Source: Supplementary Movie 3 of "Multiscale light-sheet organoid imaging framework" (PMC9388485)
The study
The authors grow mouse intestinal organoids from single cells in Matrigel, film them for days by light-sheet microscopy, and use deep learning to segment and track nuclei and cells in 3D.

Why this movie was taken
To link cell identity at the end of a recording to cell history. After filming, the organoid was fixed and stained for DLL1 and Lysozyme (Paneth cell-related markers); cells of interest were then traced back through the lineage tree. The staining itself is not part of the live recording. Left: denoised, deconvolved maximum intensity projection, H2B-mCherry (nuclei, gray) and mem9-GFP (membrane, red; colours as stated for Supplementary Movie 1). Right: segmented nuclei as 3D meshes, with backtracked nuclei in colour and others pale gray; the meaning of each colour, and of black, is not stated. Meshes are rotated to keep backtracked cells visible, so the panels need not match in orientation. One frame per 10 min; clock 00:00 to 55:20 h. Scale bar 25 µm (right panel).

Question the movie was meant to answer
Where do the cells of interest come from, and how do they and the organoid change over time?

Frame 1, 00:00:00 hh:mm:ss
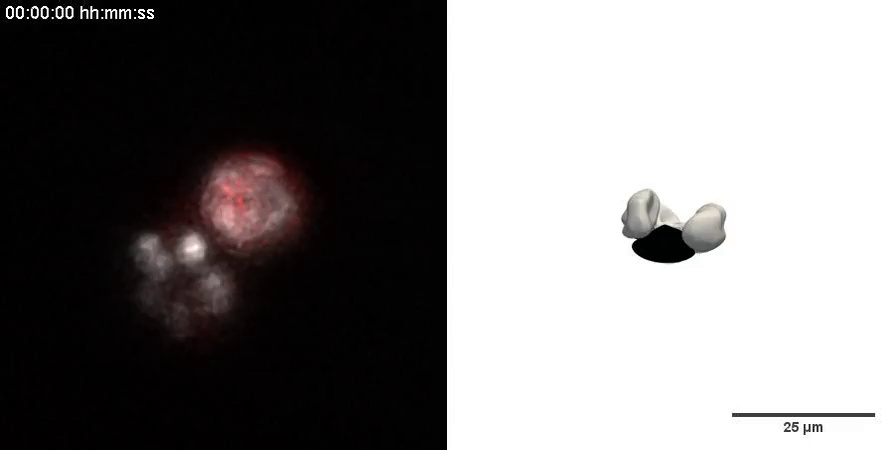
A mouse intestinal organoid is at its start here: a few cells grown from a single founder in Matrigel, which stands in for the basement membrane. In work on such cultures, the founder's progeny form a polarized epithelial cyst around a lumen. Transient YAP activation varies between cells and helps break symmetry: some cells turn on Notch ligand DLL1 and become the first Paneth cells, which secrete lysozyme and supply Wnt and Notch signals to stem cells, founding a crypt. Because DLL1 and Lysozyme were stained only after filming, fate must be read backward, by following H2B-mCherry nuclei through each division to ask when the lineages of marked cells part.

At present the organoid is a compact, round cluster. This opening frame is out of focus, so the projection cannot show where nuclei and membranes lie, and no lumen can be judged. The segmentation shows about four nuclei gathered around one another, one of them black and so possibly an ancestor of the traced cells, though the code is unstated. The neighbouring clump has bright, uneven H2B-mCherry lumps with almost no membrane signal, so it is probably dying or dead cells with condensed chromatin rather than part of the living epithelium.

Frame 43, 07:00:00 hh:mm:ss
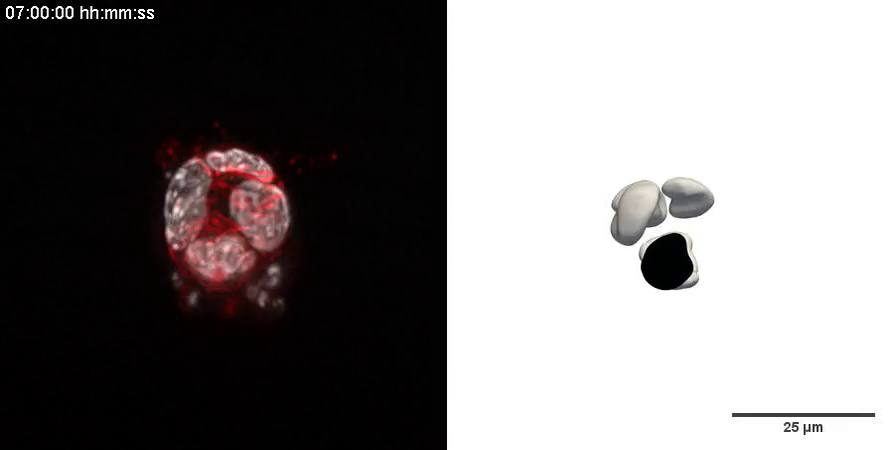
The living cells are proliferating and settling into an early cyst. One large nucleus condenses at 04:20, its chromosomes form a broad plate by 04:30, and at 04:40 two bright sets stand about 13 µm apart at opposite flanks of the cluster. Both decondense from 04:50, so this is one mitosis seen from prophase to telophase, and textured interphase nuclei with no lasting fragments rule against death.

The black nucleus shrinks to less than half its projected area at 04:20 to 04:30, just as small pale nuclei appear beside it. The traced lineage may therefore be the one dividing, with one daughter followed and its sister left pale, though rotation of the meshes or a segmentation error could also change its size.

By 07:00 the elongated cluster has rounded up, and its nuclei press against the outer edge around a nucleus-free, membrane-lined centre. This suggests apical-basal polarity, with nuclei held basally. The centre may be apical cytoplasm or a nascent lumen; the projection cannot decide.

The adjacent clump, now dispersed into dense fragments that fade, supports the dead-cell reading.

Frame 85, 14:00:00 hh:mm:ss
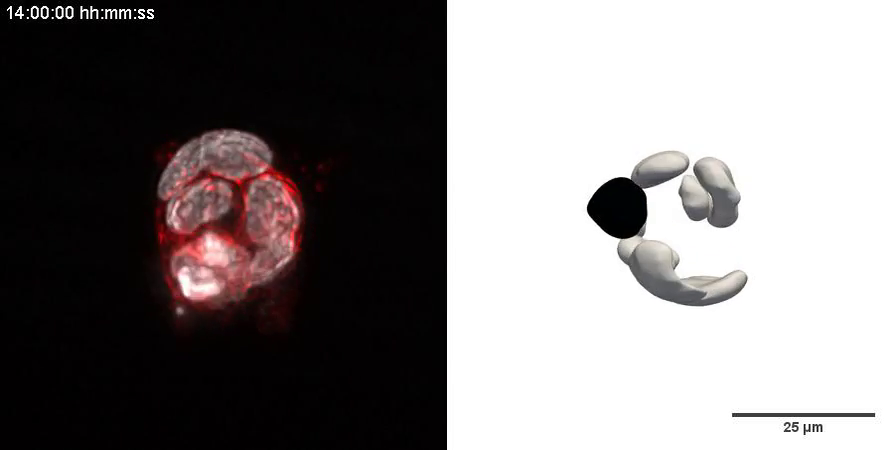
The organoid is adding cells through single mitoses while keeping them in one peripheral layer. One nucleus condenses at 07:40, and by 08:10 to 08:20 two nuclei occupy its place. A second condenses on the opposite side at 08:40, splits by 09:00 and decondenses by 09:30. A third forms a ring of chromosomes at 13:50 that gives two sets by 14:00, so the bright chromatin at one end of the cyst is a division rather than a dying cell.

The segmentation goes from about five or six nuclei to about seven or eight, though overlap makes the count approximate, and the cluster enlarges only modestly. By 14:00 the meshes form an open ring, several of them flattened along the surface, which strengthens the case for nuclei held basally around a shared apical centre. mem9-GFP outlines the contacts between them, and a dark centre opens at 07:40, but a fluid-filled lumen is still not proven.

The nuclei change neighbours in projection, so the cyst may be rotating or rearranging. The black nucleus swells until about 08:50 and then drifts smaller over more than an hour, without the abrupt halving a division would give, so its lineage probably stays in interphase.

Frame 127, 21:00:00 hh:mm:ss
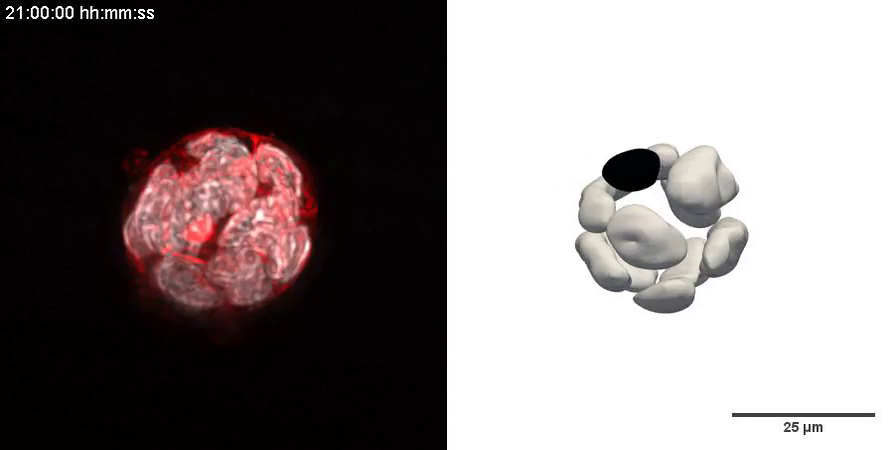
The cyst is growing through bursts of division while keeping its nuclei in a peripheral shell. The chromatin bright at 14:00 decondenses within half an hour, with no dense fragments left, which confirms mitosis. At 14:50 one cell shows two separating sets while another holds a chromosome ring, and the ring parts into two sets by 15:10. After a quiet spell, a plate at 18:40 separates at 18:50, and by 19:40 two more cells are in mitosis. This clustering suggests that sister lineages still cycle partly in step.

The black nucleus drops to about a third of its projected area between 14:50 and 15:00, inside the first burst, then regrows. This fits a division with one daughter traced and its sister pale, although the particular mitosis cannot be identified because the panels may differ in orientation.

One of the late mitoses is unusually large: its chromosome spread at 19:20 to 19:30 covers about twice the area of the earlier ones, then parts into two sets by 19:50. A polyploid cell may already be cycling, though overlapping chromosomes could exaggerate it.

The meshes rise from about eight to roughly a dozen around a nucleus-free interior. A strong mem9-GFP patch near the middle from 20:10 could be apical membrane around a small lumen, or overlapping contacts.

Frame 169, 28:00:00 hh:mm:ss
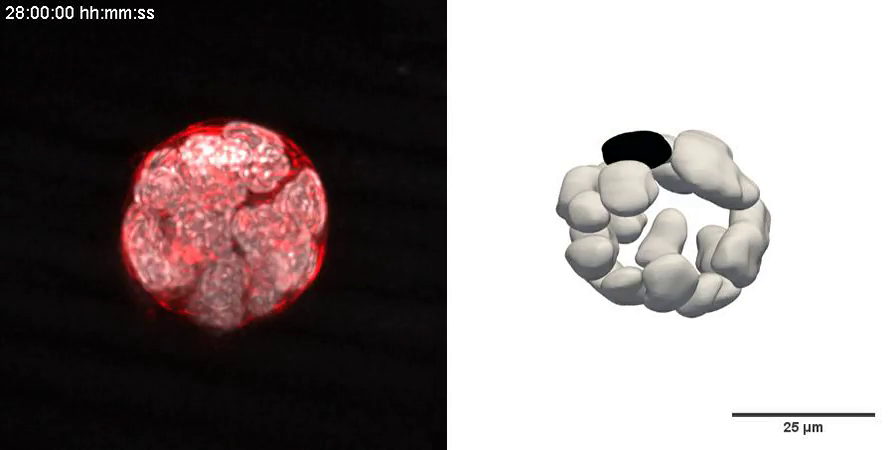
The cyst goes through its largest wave of division yet, in two pulses. Two nuclei condense at 24:10 and each parts into two sets by 24:20. From 25:00 to 25:40 at least four more cells follow. By 26:50 mostly smaller, textured nuclei remain, and the meshes number roughly 18 to 20, up from about a dozen. Further bright masses appear at 27:30 to 27:50, so cell cycles are probably only loosely in step.

The black nucleus enlarges from 22:00 and then falls abruptly to about a quarter of its projected area between 25:00 and 25:20, within the second pulse. This fits growth before mitosis and then division, with one daughter traced and its sister pale; it comes about ten hours after the previous such drop. Rotation or segmentation error could add to the change in size.

The outline turns angular around a nucleus-poor gap at 23:20 to 24:30, then rounds up again. That gap could be a lumen that briefly opened or thin cytoplasm between displaced nuclei. The central mem9-GFP patch lasts through the whole interval while nuclei divide around it, so it is better explained by a stable apical site than by chance overlap. The nuclei still form a peripheral shell and no bud appears, so crypt formation has not visibly begun.

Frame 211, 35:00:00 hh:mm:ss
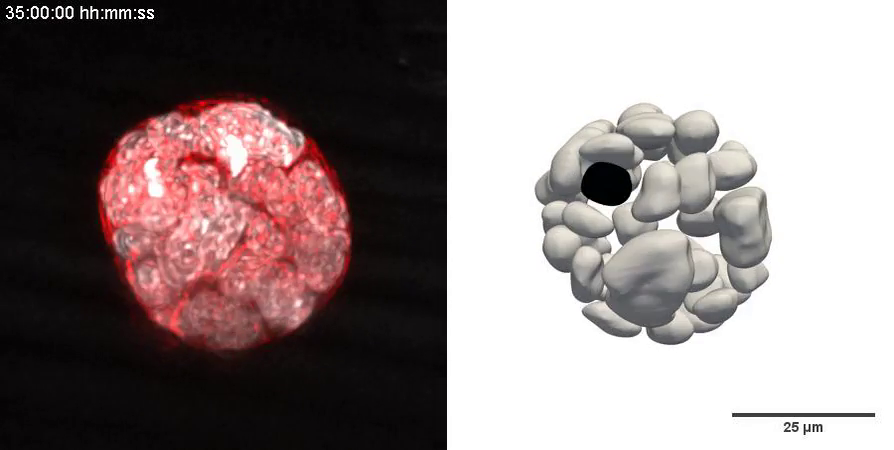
The cyst goes through another round of division that makes many nuclei smaller, and one of its cells is a giant. That cell's nucleus condenses at 29:30, forms a plate about 16 µm long by 30:00, and at 30:20 sends two large chromosome sets to opposite sides of the central gap. Plates of ordinary cells an hour later are roughly half as long, so this cell probably carried extra genome copies before it divided. From 30:40 a nucleus about 16 µm across, roughly twice the width of its neighbours, takes its place in the meshes and persists through 35:00. It is probably one of the large daughters, rather than a merged segmentation, because H2B-mCherry also shows a large speckled nucleus near the centre.

Other cells divide around 31:00 and 32:20, compact nuclei dominate by 32:40, and the meshes rise from about 20 to roughly 30. Two new bright plates at 35:00 suggest cycling continues out of step.

The black nucleus enlarges until 31:50 and drops to about a quarter of its projected area by 32:00, nearly seven hours after the last drop. This again fits growth and division with an untraced sister.

At 29:50 to 31:30 nuclei surround a dark, mem9-GFP-edged gap, better evidence for a small lumen. The giant plate lies beside it, as expected if cells round up apically to divide, which intestinal organoid cells do (PMC5702049). The cyst enlarges but still lacks a bud.

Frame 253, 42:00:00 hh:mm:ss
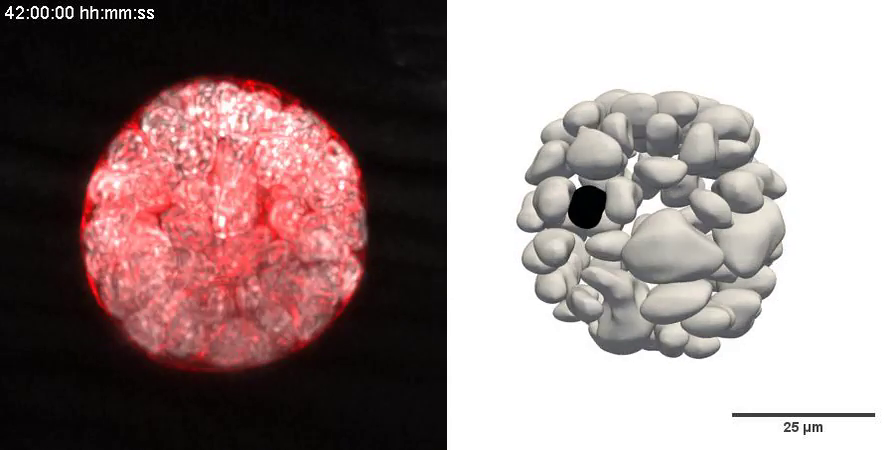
Two giant cells enter mitosis and pull their chromosomes apart while the rest of the cyst keeps dividing. By 37:20 to 39:40, H2B-mCherry itself shows oversized nuclei, one at the cyst edge and one stretched toward the centre. The edge cell forms a chromosome ring about 15 µm across at 40:20, and the central one resolves into separate rod-like chromosomes by 40:30 to 40:50. These figures are far larger than ordinary mitoses, which makes merged segmentation a poor explanation and favours polyploidy. At 41:00 the central cell's chromosomes lie in two large sets about 17 µm apart, and the edge cell's mass also breaks into two. The very large nuclei left in the meshes by 42:00 are therefore probably large daughters that kept a high chromosome number, although cytokinesis cannot be seen and either cell could still have failed to split.

Smaller bright masses recur from 36:10 to 39:40, so ordinary cells still cycle out of step. Nuclei reach perhaps 50, and the cyst widens by about 15% while keeping its peripheral shell, without a bud.

The black nucleus is enlarged through 39:40, turns lobed at 39:50 and is less than a third of its projected area at 40:00, about eight hours after the previous drop. Its lineage is probably still proliferating, at a pace like that of its neighbours.

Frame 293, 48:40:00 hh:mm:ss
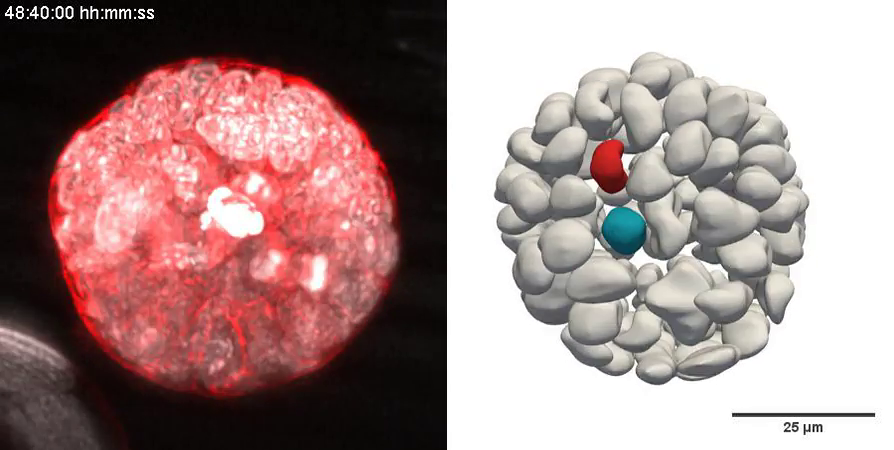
The traced lineage now splits with both daughters followed. The black nucleus regrows slowly from 44:00, and between 47:10 and 47:20 two small nuclei, red and teal, replace it about 12 µm apart. Each starts at roughly a quarter of the mother's projected area and has enlarged by more than half by 48:40. This fits growth, mitosis and nuclear re-expansion, about seven hours after the lineage's previous probable division, and supports black as the shared ancestor. If the new colours mark separate cells of interest, those cells shared a mother until about 47:15. Elsewhere in intestinal organoids, sisters nearly always take the same type and secretory mothers commit before their last division (PMC10438469), so a shared fate may already have been set. The daughters stay about 9 to 13 µm apart, and no fate difference is visible yet.

Other cells still divide. At 47:30 a chromosome ring of ordinary size, about 9 µm, is followed at 47:40 by two bright bodies, and at 48:40 two parallel sets are separating elsewhere. A lobed, intensely bright mass condenses from 47:50 beside a giant nucleus near the centre, and has stayed bright for 50 minutes without parting into two sets. A dying cell shed inward is therefore likelier than a slow mitosis.

Giant nuclei persist, so their earlier mitoses did not restore normal size throughout. The cyst widens by roughly 15–20% and remains unbudded.

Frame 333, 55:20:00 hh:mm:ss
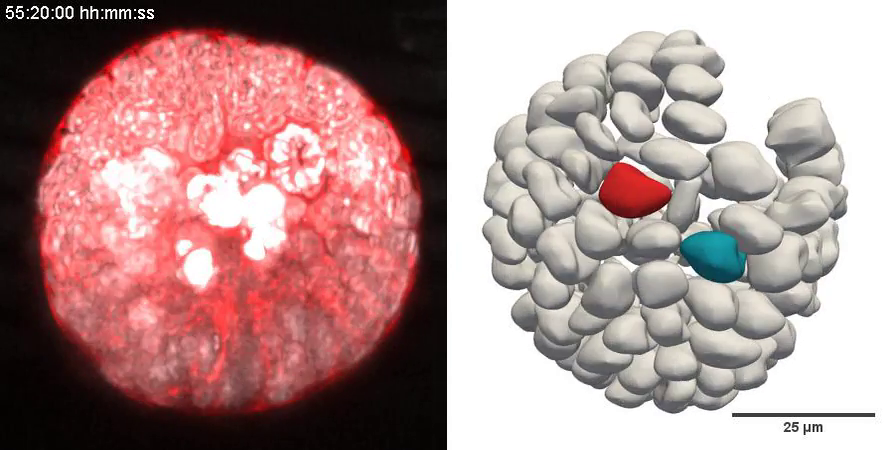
The two sisters stay undivided as they move apart in the growing epithelium. Red and teal nuclei remain about 9 to 11 µm apart until 52:20, then separate to about 18 µm by 54:20, with pale nuclei between them. Rearrangement and neighbouring divisions probably displace them, though rotation affects this distance; Paneth sisters in other organoids also part faster than unrelated neighbours (PMC10438469). Both nuclei have regrown to about their mother's size, and eight hours is about one earlier cycle, so cell-cycle exit cannot be claimed. Shared ancestry is clear; which sister carried DLL1 or Lysozyme is not. In that other work, cells positive for mature markers such as lysozyme were rarely younger than 20 hours, so an eight-hour-old sister would more probably show an early marker.

The central mass now reads as death: it stays intensely bright throughout. From 48:50 a giant nucleus next to it condenses and sprawls inward, and by 49:40 a much larger compact mass fills the centre, with a second body persisting beside it from 49:00. The large mass later breaks into lumps. These are probably dead cells in the lumen, at least one apparently a giant cell.

Ordinary mitoses continue: the chromosome ring at 55:20 is about 10 µm across, like those of normal-sized cells. Giant nuclei remain. The cyst widens by about 12%, still unbudded. The gap in the meshes is probably missing segmentation, since the living outline remains intact.

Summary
A few cells in Matrigel built a closed epithelial cyst by repeated division, holding their nuclei in a peripheral shell, as expected if apical surfaces face a shared centre. The meshes show a ring by 14:00 and a clearer shell at 28:00. Single mitoses (04:30, 07:40, 08:40, 13:50) gave way to bursts (14:50–15:10, 18:40–20:00, 24:10–25:40), so early cells cycled loosely in step; later mitoses were scattered. Visible nuclei rose from a handful to about 20 at 28:00, 50 at 42:00 and roughly 80 at 55:20, while the nuclear shell grew from about 35 to 62 µm after 28:00. A mem9-GFP patch lasting from 20:10 to 28:00, then a nucleus-poor gap at 29:50–31:30, suggest a small lumen. Oversized mitoses appear from 29:30, possibly 19:20, and two more at 40:20–41:00 separated their chromosomes. Intensely bright central masses persisted from 47:50, probably dead cells. In other work, such cysts break symmetry when DLL1-positive cells become the first Paneth cells and found crypts; no bud formed here, nor by 55 h in the study's other recordings, some of which bud later.

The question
Partly answered. The two coloured cells at the end share a mother that divided between 47:10 and 47:20, when the black nucleus was replaced by red and teal. Before that, black was followed back to the first frame as one ancestral line. Its nucleus shrank abruptly near 15:00, 25:15, 32:00 and 40:00, suggesting four earlier divisions with untraced sisters, and perhaps a fifth at 04:30. The intervals shorten from about ten to seven or eight hours. The final sisters stayed undivided for eight hours, regrew to their mother's size and separated from 10 to 18 µm after 52:20, while the organoid remained a growing cyst. The movie cannot show which sister carried DLL1 or Lysozyme, when fate was chosen, or whether either left the cycle. In other organoids, sisters usually share a type and secretory mothers commit before their last division (PMC10438469), so commitment may predate 47 h here.

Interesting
First, giant cells re-enter mitosis and segregate their chromosomes: a 16 µm plate at 30:00 with two sets at 30:20, and a 15 µm ring and rod-like chromosomes at 40:20–40:50 with two sets each at 41:00. Large size may thus be inherited through division. Failed cytokinesis or merging of sister nuclei could have started it. I am fairly confident they are oversized, less so of the cause. Integrated H2B intensity, chromosome counts and tracing their births for binucleate stages would test it.

Second, bright bodies accumulate centrally after 47:50, and a giant nucleus appears to condense and join them at 48:50–49:40. Similar bodies lie in the open lumen of another organoid in this study, in a movie about merged-nuclei progeny discarded there. Shedding could therefore remove polyploid cells. Death is likely; luminal position and polyploid origin here are inferences. Single z-planes, a live caspase reporter and backtracking would test them.

Third, division bursts blur as the cyst grows. Cells may inherit their founder's timing, then drift apart, or local signals may start to set different cycle lengths. The trend is moderately clear but judged by eye. Sister and cousin cycle lengths from the full tree, together with a FUCCI reporter, could separate inherited timing from signals shared by neighbours.

